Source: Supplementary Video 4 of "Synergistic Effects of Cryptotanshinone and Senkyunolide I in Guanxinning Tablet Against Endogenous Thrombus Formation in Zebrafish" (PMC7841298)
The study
The authors use living zebrafish embryos to test Guanxinning Tablet (GXNT), a drug made from extracts of two herbs, Salvia miltiorrhiza and Ligusticum striatum, and compounds from it. Phenylhydrazine (PHZ), a chemical used in several animals as a thrombosis inducer, is the challenge.

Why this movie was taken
It is one of a set filming blood circulation in untreated embryos, embryos given PHZ alone, and embryos given a test drug before PHZ. This is the GXNT one. By the methods, the embryo was kept in PTU to limit pigment, given GXNT (1 mg/ml in the main experiment) from 60 to 84 hours post fertilization, washed, then put in 0.75 µM PHZ for 12 h and anaesthetised for imaging. Transgenic line Tg(LCR:eGFP): red blood cells are green. Single panel, one whole fish. 50 frames; the methods give 50 frames per second. No scale bar or clock.

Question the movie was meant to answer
What is the movement of red blood cells like in an embryo given GXNT before PHZ, and where in the body is it seen?

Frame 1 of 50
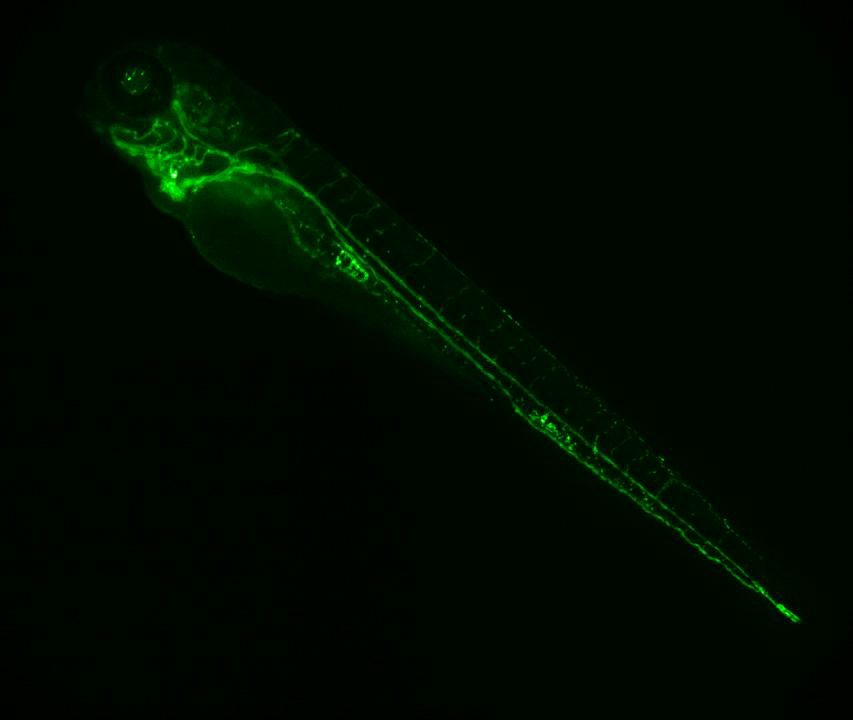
This is a zebrafish larva of about four days, whose closed circulation runs as a single loop. The heart pumps blood through the aortic arches to the head and dorsal aorta; blood turns back near the tail tip, and the cardinal veins return it to the heart. The globin LCR drives GFP in red blood cells, so the vessels show up only where these cells fill them. In other work, PHZ oxidises haemoglobin and damages red cell membranes, which can make cells sticky, lyse them and promote clotting; in larvae, cells then pool in tail veins and fewer reach the heart. The test is whether red cells still circulate when GXNT was given first.

Here red cells are plentiful in the heart, arch vessels and the large vein entering the heart over the yolk, and they fill two parallel trunk vessels, the aorta and the vein below it, almost to the tail tip. The intersegmental vessels hold few cells. Bright spots behind the yolk and at the start of the tail could be slow or lodged cells, blood-forming tissue or gut autofluorescence, and the dense tail tip could be packed cells or simply the turning loop. Filled vessels suggest the route is open, but a single frame cannot show flow.

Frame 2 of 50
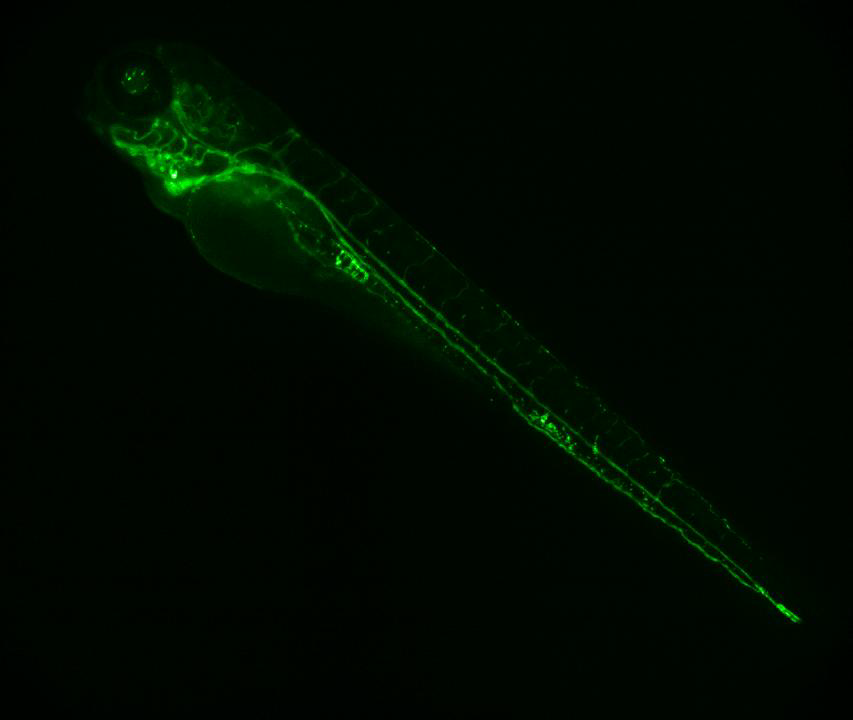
The heart is beating and moving red cells. Between these frames, the ventricle, the red cell-filled chamber at the front of the yolk, draws in from its lower and front edges and becomes compact, while the lobe of blood between it and the yolk vein, probably the atrium, looks fuller. This fits the end of ventricular ejection with the atrium already refilling, though two frames cannot rule out another phase of the cycle. Fine head vessels behind the eye also show more red cells, so delivery to the head is probably under way.

The trunk circuit is moving too. In the main vein the pattern of brighter and darker stretches shifts headward, by about 1% of body length in the front trunk and half of that in the tail, while in the tail the aorta's pattern shifts tailward. Blood is therefore going out by the aorta and coming back by the vein. The brightest spot by the heart and the clusters behind the yolk and at the start of the tail hold their shapes, so they are not flowing at this timescale. That fits fixed tissue signal or lodged cells. The dense tail tip is also still, although the pattern of cells changes in both trunk vessels just ahead of it.

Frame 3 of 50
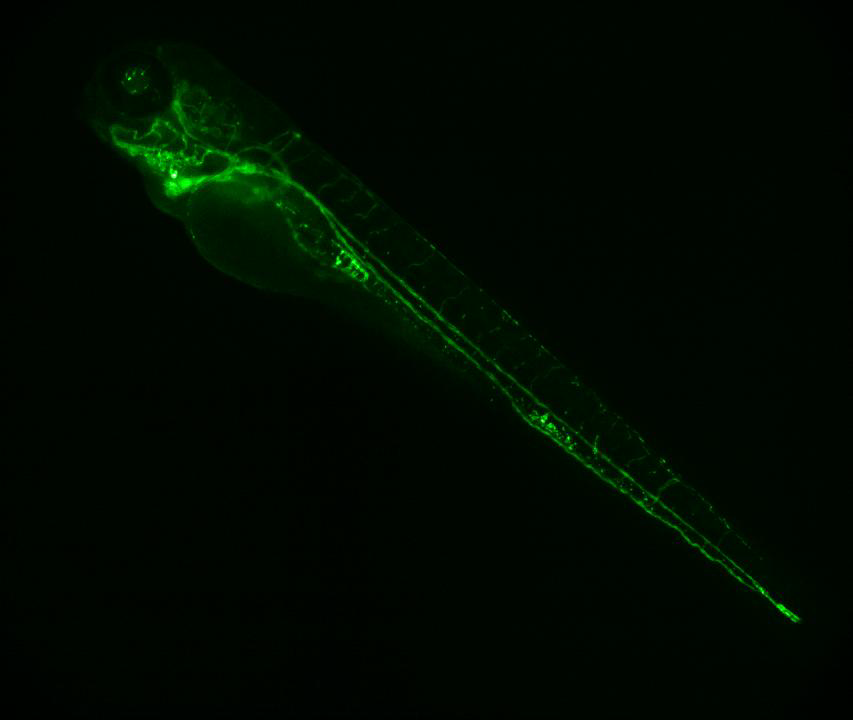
The atrium is filling while the ventricle is still small. The lobe of blood at the venous inlet grows and brightens, and a slight waist separates it from the compact ventricle at the front of the yolk. That fits venous return collecting in a relaxed atrium before its valve lets it through. In the gill arches and outflow region, red cells that were smeared now resolve into a finer, speckled pattern, and several arch vessels carry less signal, as expected when delivery slows between ejections.

Return flow continues through this pause: the pattern in the main vein again shifts headward by about the same distance, while the aorta still carries cells toward the tail. Cells also shift in the small trunk vessels, where short stretches of signal in the intersegmental vessels above the yolk and along the back differ from the previous frame. These vessels are therefore sparsely filled but probably perfused, though direction cannot be read from two frames. The clusters behind the yolk and at the start of the tail stay put.

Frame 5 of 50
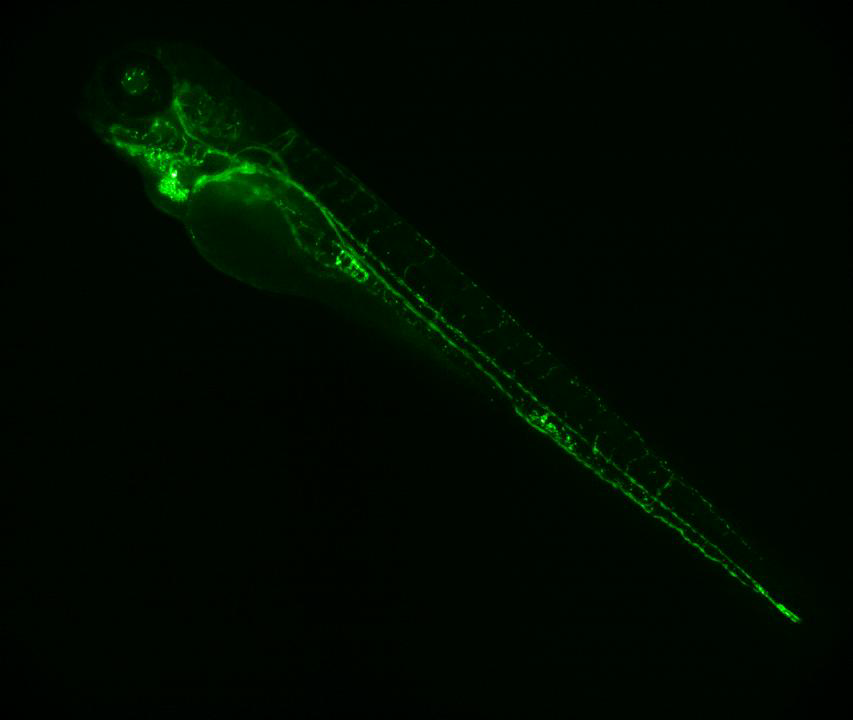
The atrium has emptied into the ventricle, and the heart is briefly cut off from its venous supply. Over two frames, the dense blood at the inlet disappears, leaving a dark gap at the end of the yolk vein, while the chamber below the bright spot swells and packs with distinct cells. This fits an atrium contracting into a filling ventricle, though a full atrium with a closed inlet could look similar.

The arteries favour the first reading. The aorta changes from a continuous band to a string of separate cells, seen first in mid-trunk and then over more of its length, and head and arch vessels also break into dots. These aortic cells still move toward the tail, but only about half as far per frame as before, so they blur less: aortic flow is pulsatile and is now near its slowest. The main vein stays smoother in the front trunk and its headward flow does not slow, so venous return is steady across this part of the beat. The fixed clusters and dense tail tip do not change.

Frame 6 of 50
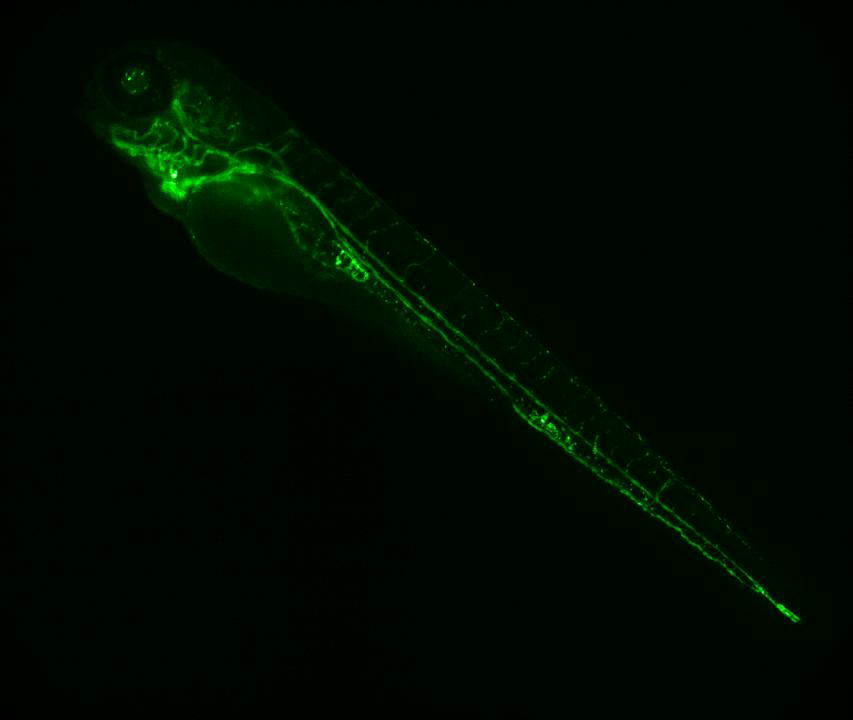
The ventricle ejects. In one frame, the chamber packed with distinct cells shrinks and its contents smear. At the same time the arch and head vessels turn from dots into continuous streaks, and the aorta changes from a string of cells to a smooth line along most of the trunk. Red cells driven faster would blur like this within one exposure, so the pulse probably reaches well down the aorta. The shrinking of a chamber just as the arteries speed up is what identifies it as the ventricle.

Red cells also fill the dark gap between the yolk vein and the heart, as expected if the atrium relaxes and takes in venous blood while the ventricle contracts. The main trunk vein stays smooth and keeps carrying cells headward, and the clusters behind the yolk and at the start of the tail keep their shapes. The dense tail tip does not move, so the cells there are not part of the flow.

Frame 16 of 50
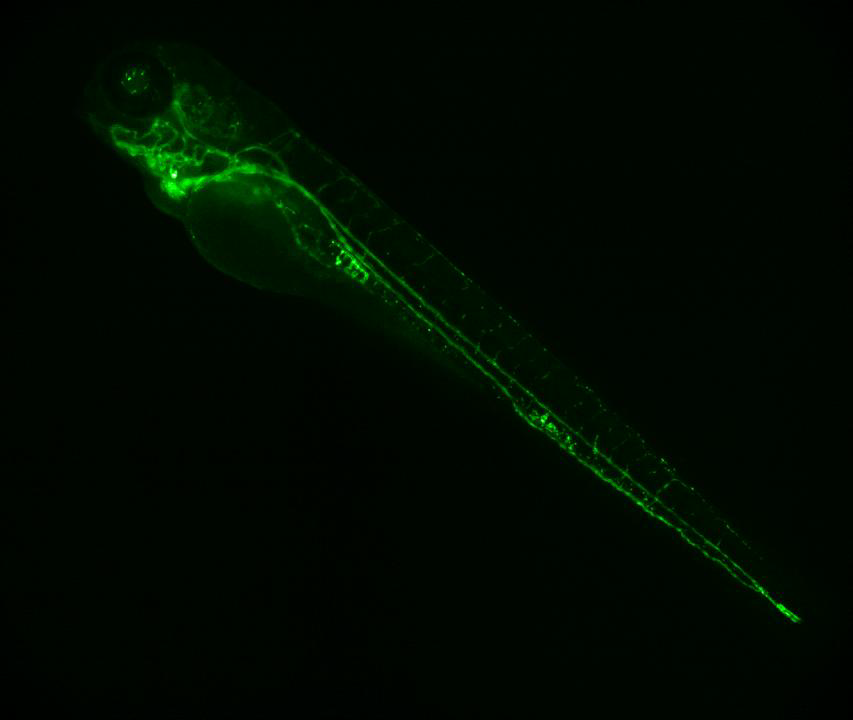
The heart is beating regularly and each beat sends red cells down the trunk. The ventricle is compact while the arteries look smooth, then it refills over a few frames. It swells with distinct cells just as a gap opens at its venous inlet, fitting atrial emptying. In the next frame the ventricle shrinks, the inlet refills and the aorta's beads of cells merge into a smooth line. Aortic cells move tailward throughout, fastest just after each ejection, so aortic flow is pulsatile. In the main vein, cells run headward at a nearly constant pace, about twice as fast in the front trunk as in the tail, probably because tributaries join on the way. There is no visible loss of red cells from the heart or main vessels.

One beat takes about five frames. At 50 frames per second that would be 600 beats per minute, far above the usual rate of roughly 120 to 180 in larvae, so the frames are probably spaced wider than 20 ms. The clusters behind the yolk and at the start of the tail persist. The aorta and vein stay in motion right up to where they meet near the tail tip, while the dense signal beyond that turn is stationary.

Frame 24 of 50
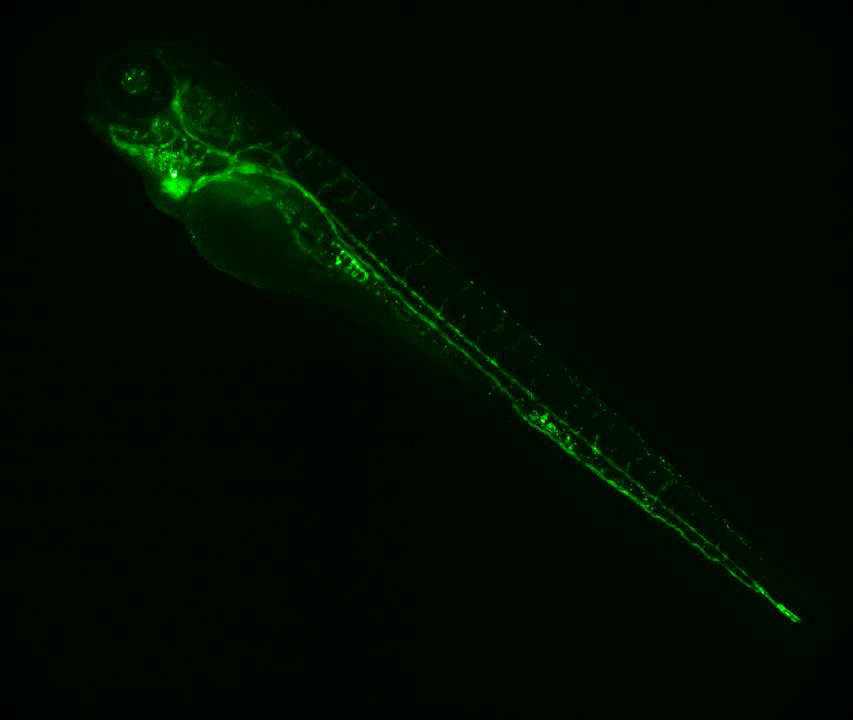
The heart keeps the same rhythm, and red cells are still being delivered to the head and trunk, with no sign of stalling or pooling in the main vessels since the last note. The current frame catches late filling. The ventricle is swollen with red cells, and a dark gap separates it from the yolk vein, where the atrium has probably just emptied. Its contents look smeared here, but at the same stage one beat earlier they resolved into distinct cells a frame later, which suggests that cells rush in and then briefly slow before ejection.

Arch cells already appear as dots while the front aorta is only partly beaded, so slowing seems to show near the heart before it spreads along the trunk. Elastic recoil of the outflow tract, a compliant chamber in fish (PMC8596013), could sustain that trunk flow. The main vein keeps its steady headward flow. Short streaks pass along the intersegmental vessels, some running up from the aorta and others down toward the vein, as expected of arterial and venous segments, so these vessels are sparsely perfused in both directions. The fixed clusters and the dense tail tip beyond the turn do not move.

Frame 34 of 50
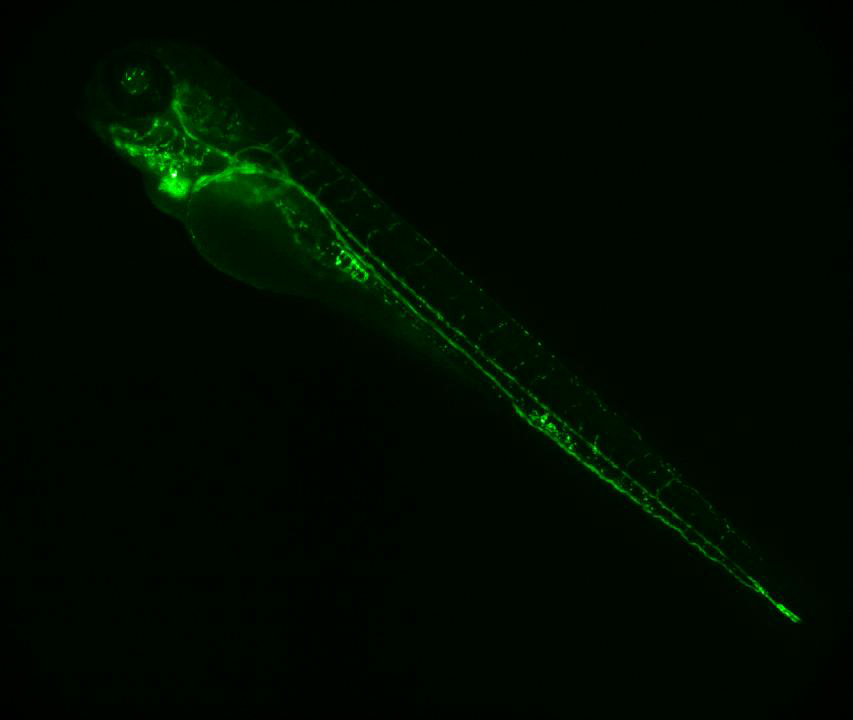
The circulation is in a steady state: ten frames, about two beats, later, the heart still takes in and ejects red cells in the same order. In the latest beat the ventricle compacts within one frame as the arteries turn smooth. The venous inlet then stays packed for about three frames, until the ventricle abruptly swells and the inlet gap reopens. This suggests the atrium collects venous blood slowly and empties it quickly. Flow in the main vein has not slowed, so return from the trunk keeps pace with output.

The current frame is again late filling. At this point in the early five-frame cycles the ventricle had barely begun to swell, whereas now it is well filled, so the beat is slightly shorter than five frames.

In one intersegmental vessel above the back of the yolk, a few isolated cells that had been climbing from the aorta slow to a crawl while the next vessel still carries cells briskly down to the vein. This could be a local drop in driving pressure or cells dragging in a narrow lumen, and perfusion along the body otherwise continues. The main vessels remain filled, with no progressive pooling visible. The clusters and tail tip are unchanged. GXNT's contribution cannot be judged from this fish alone.

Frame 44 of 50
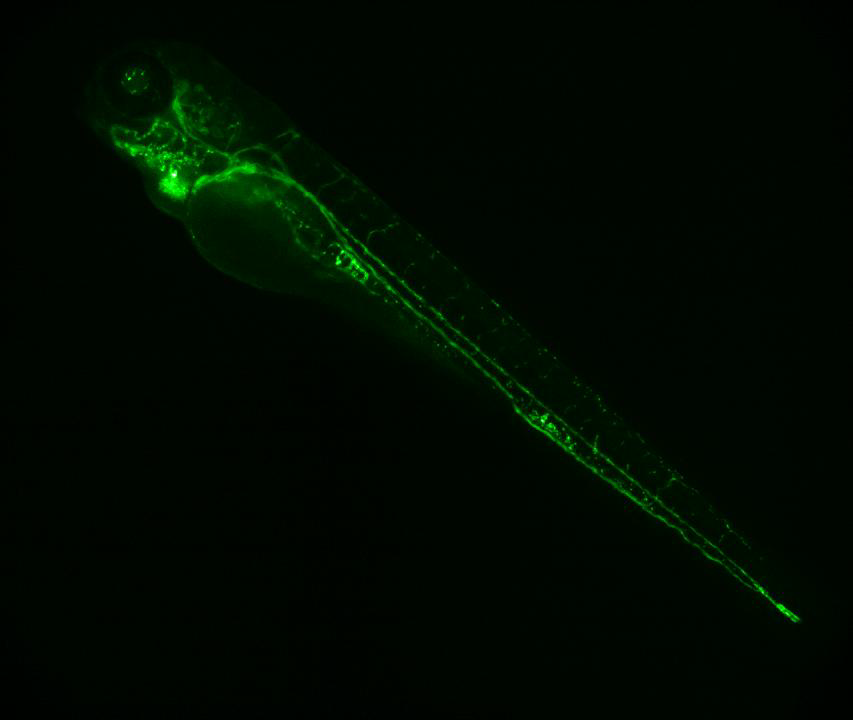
The circulation has held its steady state: red cells still return through the trunk and yolk veins, fill the ventricle and leave for the arches and trunk with no visible decline. Over the last beat the ventricle narrows around distinct cells, then compacts as the inlet packs with blood. The inlet stays joined to it for about three frames, until the ventricle abruptly swells and the gap reopens, again fitting slow atrial filling and fast emptying.

The ventricle is slightly fuller than ten frames ago, and the inlet gap is again open, which continues the slow advance expected of a beat just under five frames. The aorta is again partly beaded.

One intersegmental vessel above the yolk carries files of red cells from the back down toward the main vein, while in the vessel just ahead of it a few cells still creep upward and nearly stop. Small-vessel perfusion is therefore uneven but continuing. The dense tail tip is unchanged and stationary, yet cells keep turning from aorta to vein just ahead of it, and none accumulate there at the heart's expense. This argues against gross, progressive blockage, though small lodged clots remain possible.

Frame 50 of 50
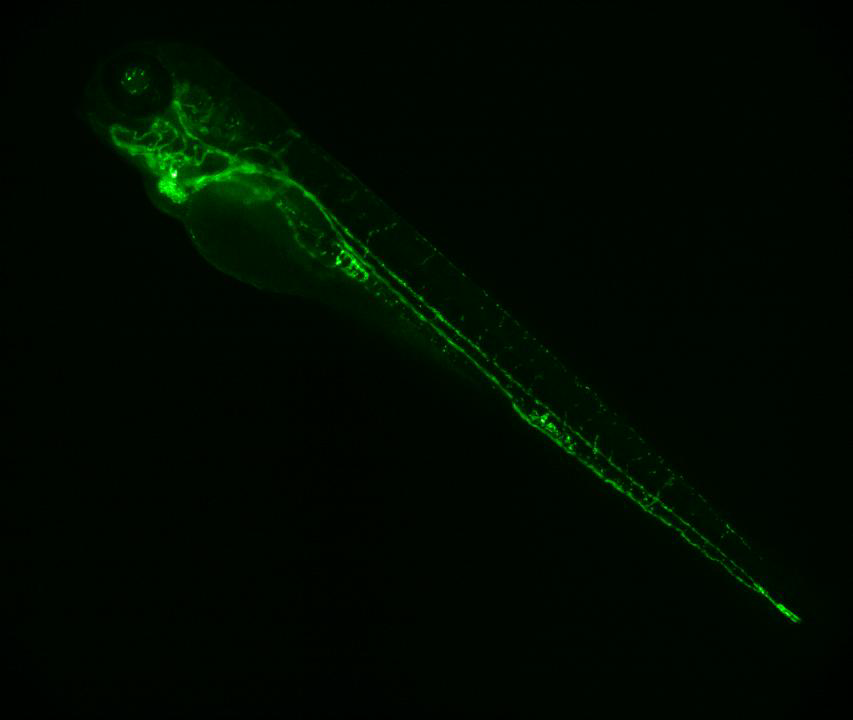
The heart completes another beat and starts the next ejection, and red cells are still circulating as the movie ends. The ventricle compacts while blood packs the venous inlet for about three frames, swells again as the gap reopens, and now narrows around distinct cells as the inlet refills. Arch and jaw vessels have already turned from dots to continuous streaks, while the aorta along the trunk is still beaded. Ejected blood therefore probably speeds up near the heart first and the pulse reaches the trunk later. The arches are smoother than five frames earlier, as expected if the beat is slightly under five frames.

Over the whole movie, red cells keep moving through the heart, arches, head and aorta, turn near the tail tip and return headward in the main vein at a steady pace, and sparsely enter intersegmental vessels, without progressive pooling. The dense signal beyond the turn, and the clusters behind the yolk and at the start of the tail, never move and could be lodged red cells. This fits preserved circulation after GXNT and PHZ, but protection needs comparison with untreated and PHZ-only fish.

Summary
Red cells circulate through this larva for the whole movie, driven by a steadily beating heart. Venous blood packs the heart's inlet, probably the atrium, for about three frames, then leaves abruptly as the ventricle swells (frames 5, 34). The ventricle then compacts and ejects (frames 6, 16). About ten beats occur, one every 4.9 frames; the phase creeps forward steadily, so the beat is regular and slightly shorter than five frames.

Aortic cells move tailward in pulses. In the front trunk they cover about 2.5% of body length per frame just after ejection and about 0.6% at the end of filling, when they appear as separate beads (frames 5, 50). Farther down the tail the swing is smaller. The main vein returns cells headward at a nearly constant pace, about 1% of body length per frame in the trunk and half that in the tail. Cells enter intersegmental vessels sparsely. No filling is lost from frame 1 to 50.

Ten beats per nominal second would be 600 per minute, implausibly fast, so the frames are probably spaced wider than 20 ms and absolute times and speeds are uncertain.

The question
Red cell movement is continuous, pulsed in the arteries and steady in the main vein. It is seen in the heart and its inlet from the yolk vein, the arch, jaw and head vessels (frames 1, 3, 5, 6, 16, 34, 50), along the whole trunk aorta, around the turn near the tail tip, back along the main vein, and sparsely in intersegmental vessels (frames 3, 34, 44). Only the dense tail tip beyond the turn, and the clusters behind the yolk and at the start of the tail, stand still. In the study's untreated fish the same route flows freely; in its PHZ-only fish the heart holds few red cells, trunk flow is faint and immobile deposits line the tail. This fish is close to the untreated one in its main vessels. That fits protection by GXNT, but one fish per group cannot establish it.

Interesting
First, the clusters behind the yolk, at the start of the tail and at the tail tip never move. The untreated fish lacks comparably dense deposits, while the PHZ-only fish has immobile signal in similar regions, so lodged or engulfed red cells left by PHZ are more likely than normal tissue signal. Protection may then be partial: flow is kept, but some deposits remain. My confidence is moderate, because brightness was not matched between movies. A vessel and a macrophage reporter, plus a thrombocyte reporter and longer filming, would test it.

Second, intersegmental vessels carry few cells although the aorta is full. Several run from the back down to the vein and others up from the aorta, as expected of a trunk whose intersegmental vessels are about half arteries and half veins (PMC6737902). In one upward vessel above the back of the yolk, isolated cells slow almost to a stop from about frame 26, which could reflect plasma skimming, stiffer cells after PHZ or a narrowed lumen. My confidence in the slowing is high, in any cause low. A vessel reporter with a plasma tracer, plus red cell counts in all groups, would test this.

Third, the front trunk aorta lags the arches by about 0.8 frame, a sixth of a beat, and the tail aorta lags slightly more. Outflow-tract recoil and vessel compliance could explain it. Also, one beat lasts about 2.7 frames in the untreated fish but about five here and in the PHZ-only fish. If the sampling is the same, PHZ may slow the heart and GXNT may not restore it. My confidence in the arch-to-trunk lag is moderate, in the slowing low. Faster, timestamped imaging with velocity measurement at several aortic sites in all groups would test both.

